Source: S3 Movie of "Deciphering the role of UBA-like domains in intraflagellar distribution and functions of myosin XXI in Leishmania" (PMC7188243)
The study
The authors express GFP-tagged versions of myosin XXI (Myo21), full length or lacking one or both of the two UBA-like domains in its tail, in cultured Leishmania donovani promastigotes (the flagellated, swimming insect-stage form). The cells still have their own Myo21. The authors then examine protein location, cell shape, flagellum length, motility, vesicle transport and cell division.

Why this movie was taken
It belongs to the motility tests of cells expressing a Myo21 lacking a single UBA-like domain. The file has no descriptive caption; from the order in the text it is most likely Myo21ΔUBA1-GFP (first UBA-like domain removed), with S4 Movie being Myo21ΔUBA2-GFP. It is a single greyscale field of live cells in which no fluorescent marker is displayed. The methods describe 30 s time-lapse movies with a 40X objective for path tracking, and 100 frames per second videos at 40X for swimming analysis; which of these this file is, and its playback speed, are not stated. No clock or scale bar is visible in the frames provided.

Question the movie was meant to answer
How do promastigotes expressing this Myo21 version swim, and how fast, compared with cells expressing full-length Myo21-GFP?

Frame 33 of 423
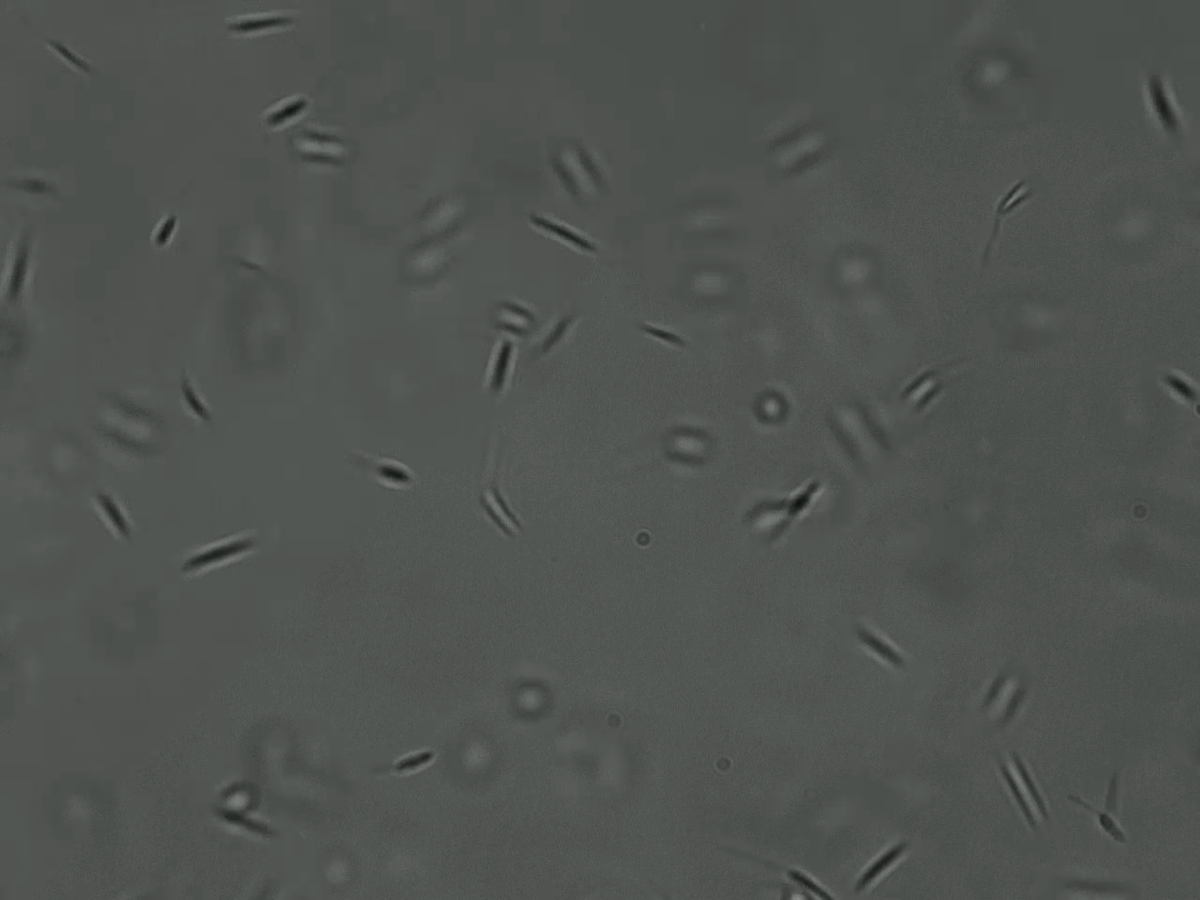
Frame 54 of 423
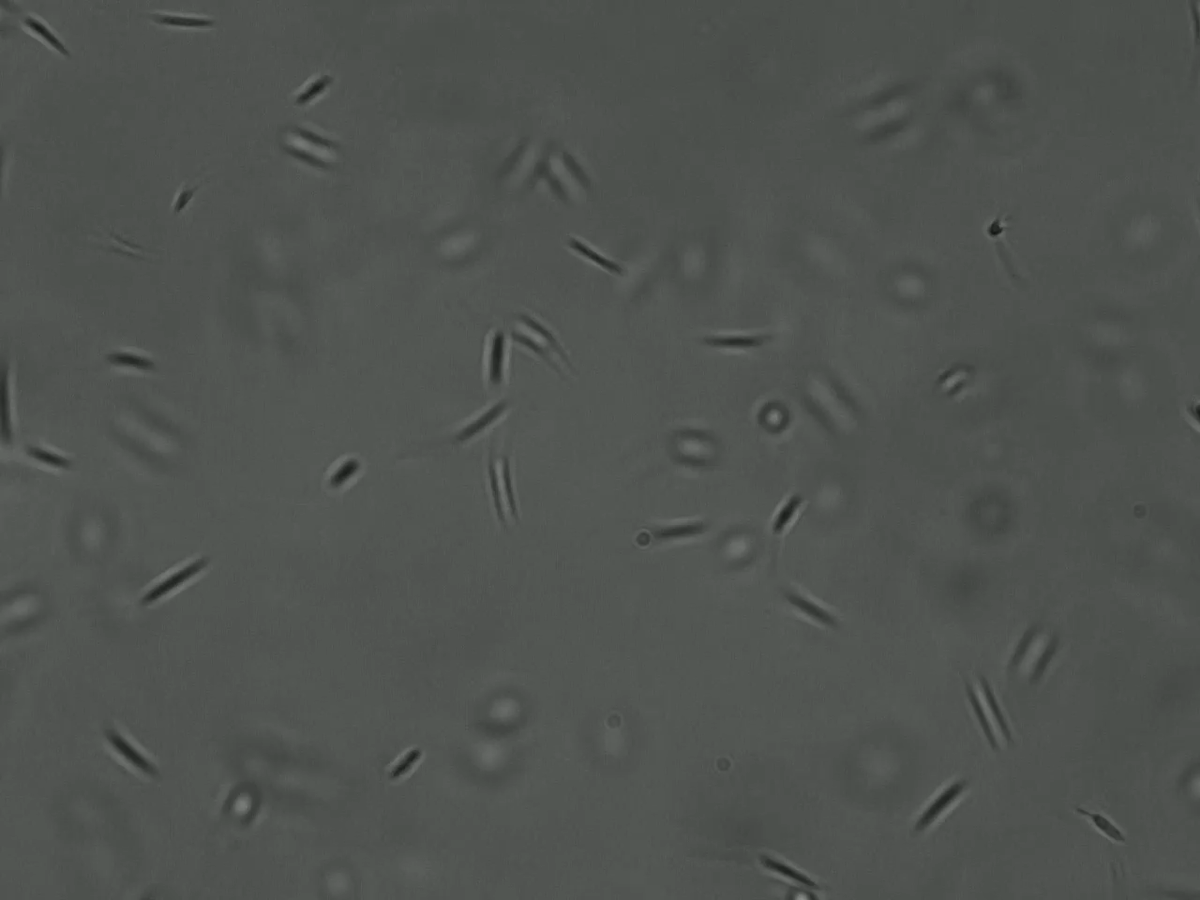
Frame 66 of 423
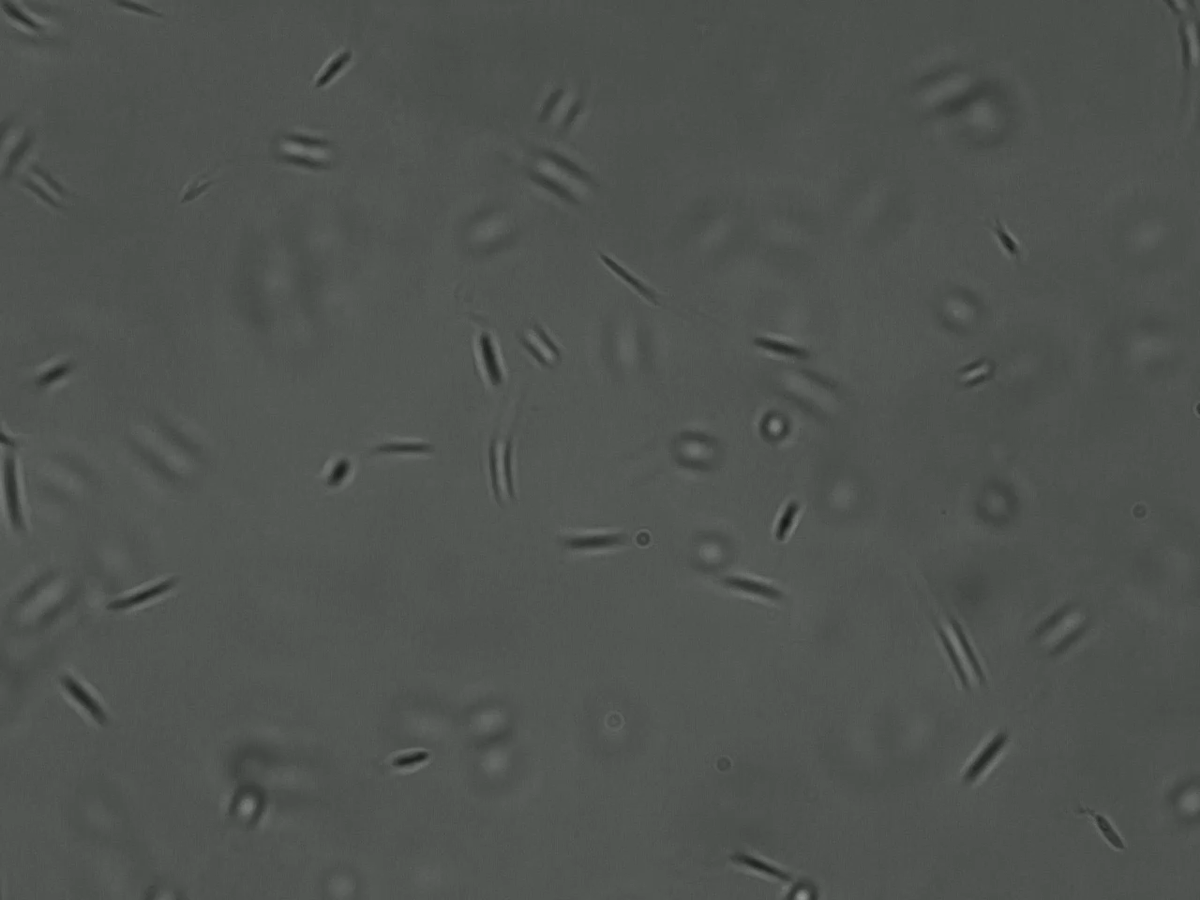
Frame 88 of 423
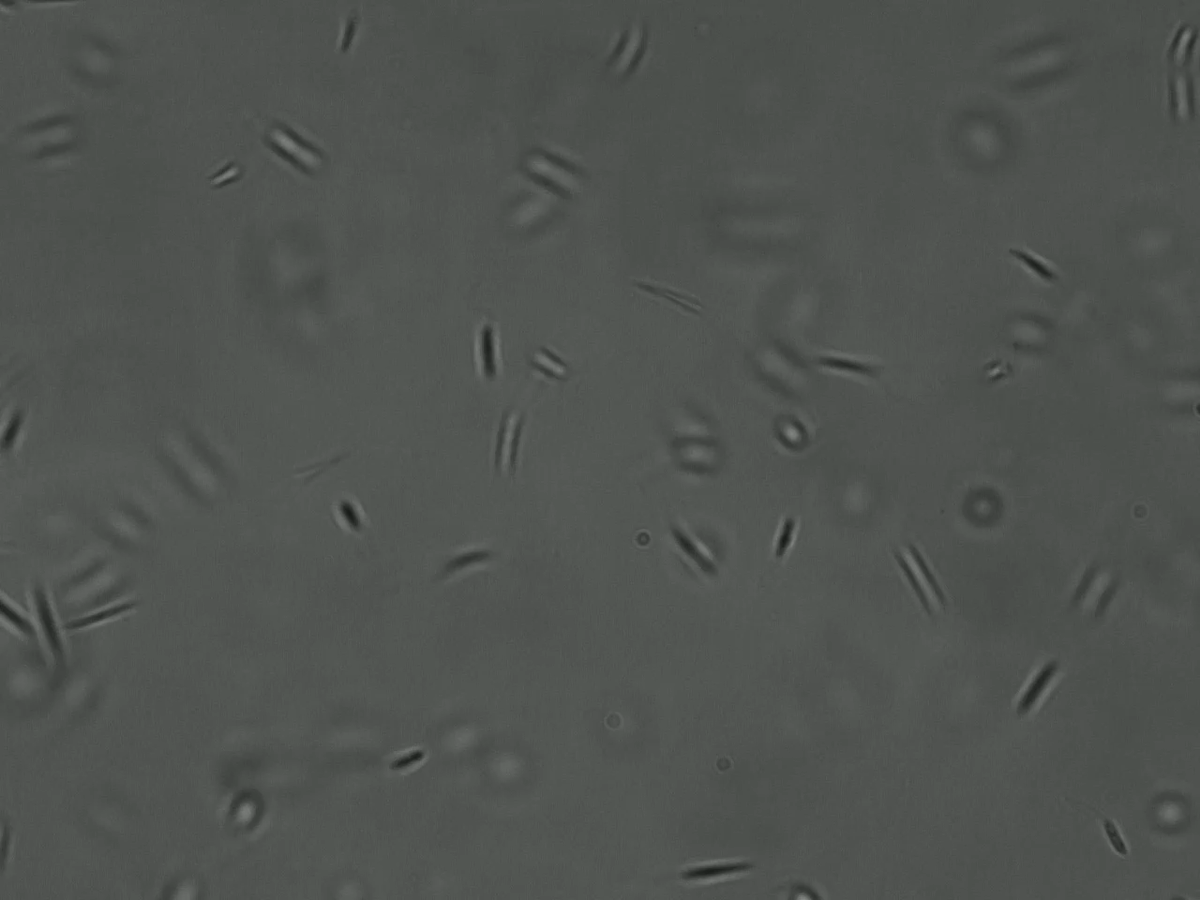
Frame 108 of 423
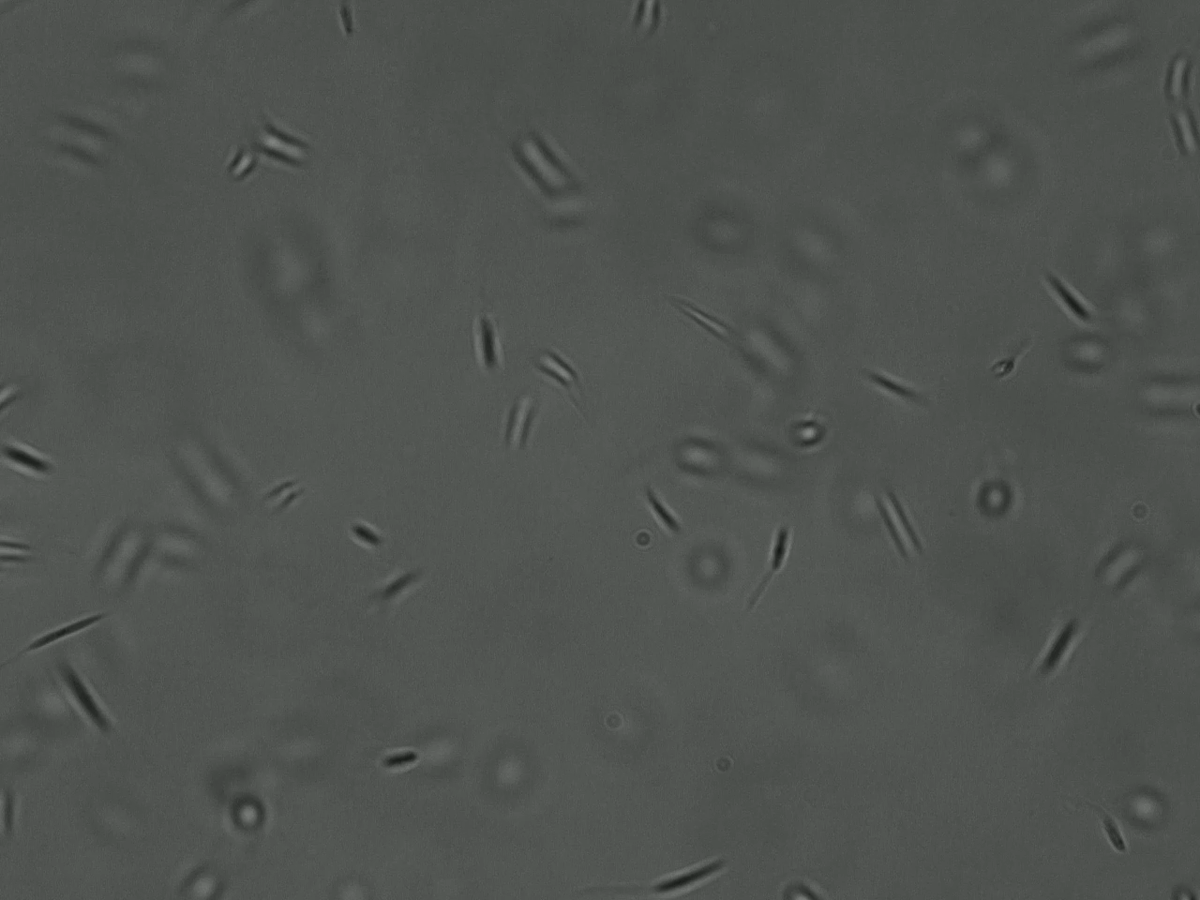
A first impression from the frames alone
Cells hold an end-on pose for many images, come into focus, then tip over. The profile right of centre stays round from about frame 25 to 205 with little lateral movement. Its ring shrinks and sharpens (120-195), becomes a dark spot (205), then lengthens into a body (217) that creeps away with its flagellum ahead (277-385). The upper-right ring also stays nearly in place for a long time, contracts to a small crisp ring (313-390), and looks elongated by 422. A long, stable upright pose ending as the cell comes into focus is unlike brief tumbling. It suggests travel along the optical axis, by vertical swimming or by sinking while upright, followed by reorientation, possibly at a surface. The notes record the tipping but not the long approach or its repetition. Two cases could be coincidence, and the position of the glass is unknown.

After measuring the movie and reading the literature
Upright parasites change depth, then tilt
Two nearly end-on parasites in this movie slowly move toward the sharp layer and tilt over, but only one of them tilts in focus, and other cells move the opposite way or tilt while blurred, which fits ordinary movement in a deep drop of liquid.

What could not be tested comes first. There is no depth calibration, no immotile-cell control, no clock and no known glass position. The movie therefore cannot show that these cells swam along the optical axis under their own power.

A slender cell seen along its length looks round, and away from focus its image becomes a ring that widens with defocus. Both named rings shrink and later lengthen (2 of 2). The one right of centre falls from 16 to 3.5 px in radius over frames 21-205, and its core turns from bright to dark; it then lies flat and creeps away. The upper-right ring falls from 17-18 to 11 px and tilts late, still bright-cored and defocused. Thus 'come into focus, then tip' is true of 1 of 2. The first cell was also oblique at the start and wobbled on the way. The 'many images' are about 17 distinct pictures, because each is repeated ten or eleven times.

Across four movies, 132 long tracks gave 20 shrinking, 18 growing and 94 with no clear trend. The mean change is near zero in each movie, which argues against focus drift and one-way sinking. Measurements that count against a strong reading are these: among the 52 rounder profiles, growth outnumbers shrinkage 12 to 7; profiles share a sideways drift in every movie; and the first ring's sideways motion is about equal to that drift. Passive carriage by flow is therefore a serious rival.

Seven contracting profiles that later tilted were picked by eye, three of them in cells with full-length protein. Only one tilted in focus. Some growing profiles in S4 tilt too. Tilting is thus not tied to the focal layer in these examples, and it does not need the UBA-like domain deletion; rates were not compared between lines. The S2 movie gave no convincing case.

The best reading is ordinary change of depth and ordinary turning in a deep sample, by swimming plus flow (about 70%), with mainly passive carriage next (about 22%). A turn caused by glass remains possible for one cell.

The source paper's motility figures, Fig 5 and S6, plot flat tracks and speeds only, and S5 plots cell size. The nearest paper opened, PMC8238501, already tracks Leishmania travelling and turning in three dimensions; defocus as a depth cue and beat reversal as a way to turn are also in print, and wall alignment has been simulated. What remains new is only these particular examples.

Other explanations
1. Passive carriage (settling or slow convection) of an upright cell which later swims: about 22% as main cause. For: ring 1's sideways motion matches the common drift; depth change is slow; no immotile control. Against one-way settling: 20 shrink and 18 grow, mean near zero. Convection with up and down branches is not excluded. Ring 1's wobble shows reorientation but not thrust.
2. Reorientation caused by glass: about 5%. For: ring 1 stays sharp after tipping; wall alignment is predicted. Against: 6 of 7 tilts occur out of focus, and ring 1 was already oblique at f10-21. The glass position is unknown, so ring 1 alone cannot be decided.
3. Focus drift or file artefact: about 2%. Against: opposite trends together in 5 of 6 S3 windows and a steady neighbour. Repeated frames inflate the apparent duration about tenfold.
4. Effect of removing one UBA-like domain: about 1%. S1, full length, shows 3 of the 7 contract-then-tilt cases; rates were not compared.

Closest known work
Nearest, PMC8238501 (passages opened): holographic 3D tracks of L. mexicana; procyclics on slow meandering helices, metacyclics with runs and sharp reorientations. Same: travel and turning in depth. Differs: calibrated depth, another species, no end-on ring pose in the passages read.
PMC6737910 (passages opened): 3D flagellar imaging in a 250 um chamber; describes bright-field defocus as a semi-quantitative depth cue and beat reversal as causing reorientation. Same optical principle; differs in studying beats.
PMC6333917 (passages opened): simulated L. mexicana tends to stand perpendicular to a wall, flagellum tip first. Resembles an upright approach; no wall is located here.
PMC7595685 (passages opened): asymmetric beat rotates the cell. A possible mechanism for tilting, not tested here.
Left as new: only these particular L. donovani examples, with no new principle shown.

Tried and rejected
Focus drift: not supported, though the first S3 window was one-sided. Dust as a focus standard: rejected. One-way sinking: mean trend near zero. Tilt tied to focus: 1 of 7. My earlier wording that one S2 case supports tilting was withdrawn after measuring it. My earlier low weight for passive transport was raised after finding common lateral drift. Depth and vertical speed in micrometres: abandoned for lack of clock, scale and z stack. S6 scale bar not used: if the panel is this field, cell bodies would be far longer than the roughly 6-11 um plotted in S5 Fig for this line (by eye). Checks failed and gave no data. Ring 2 fits before about f118 followed other objects and were discarded. The 7 cases were chosen by eye from shrinking tracks, so they give no frequency for all cells.

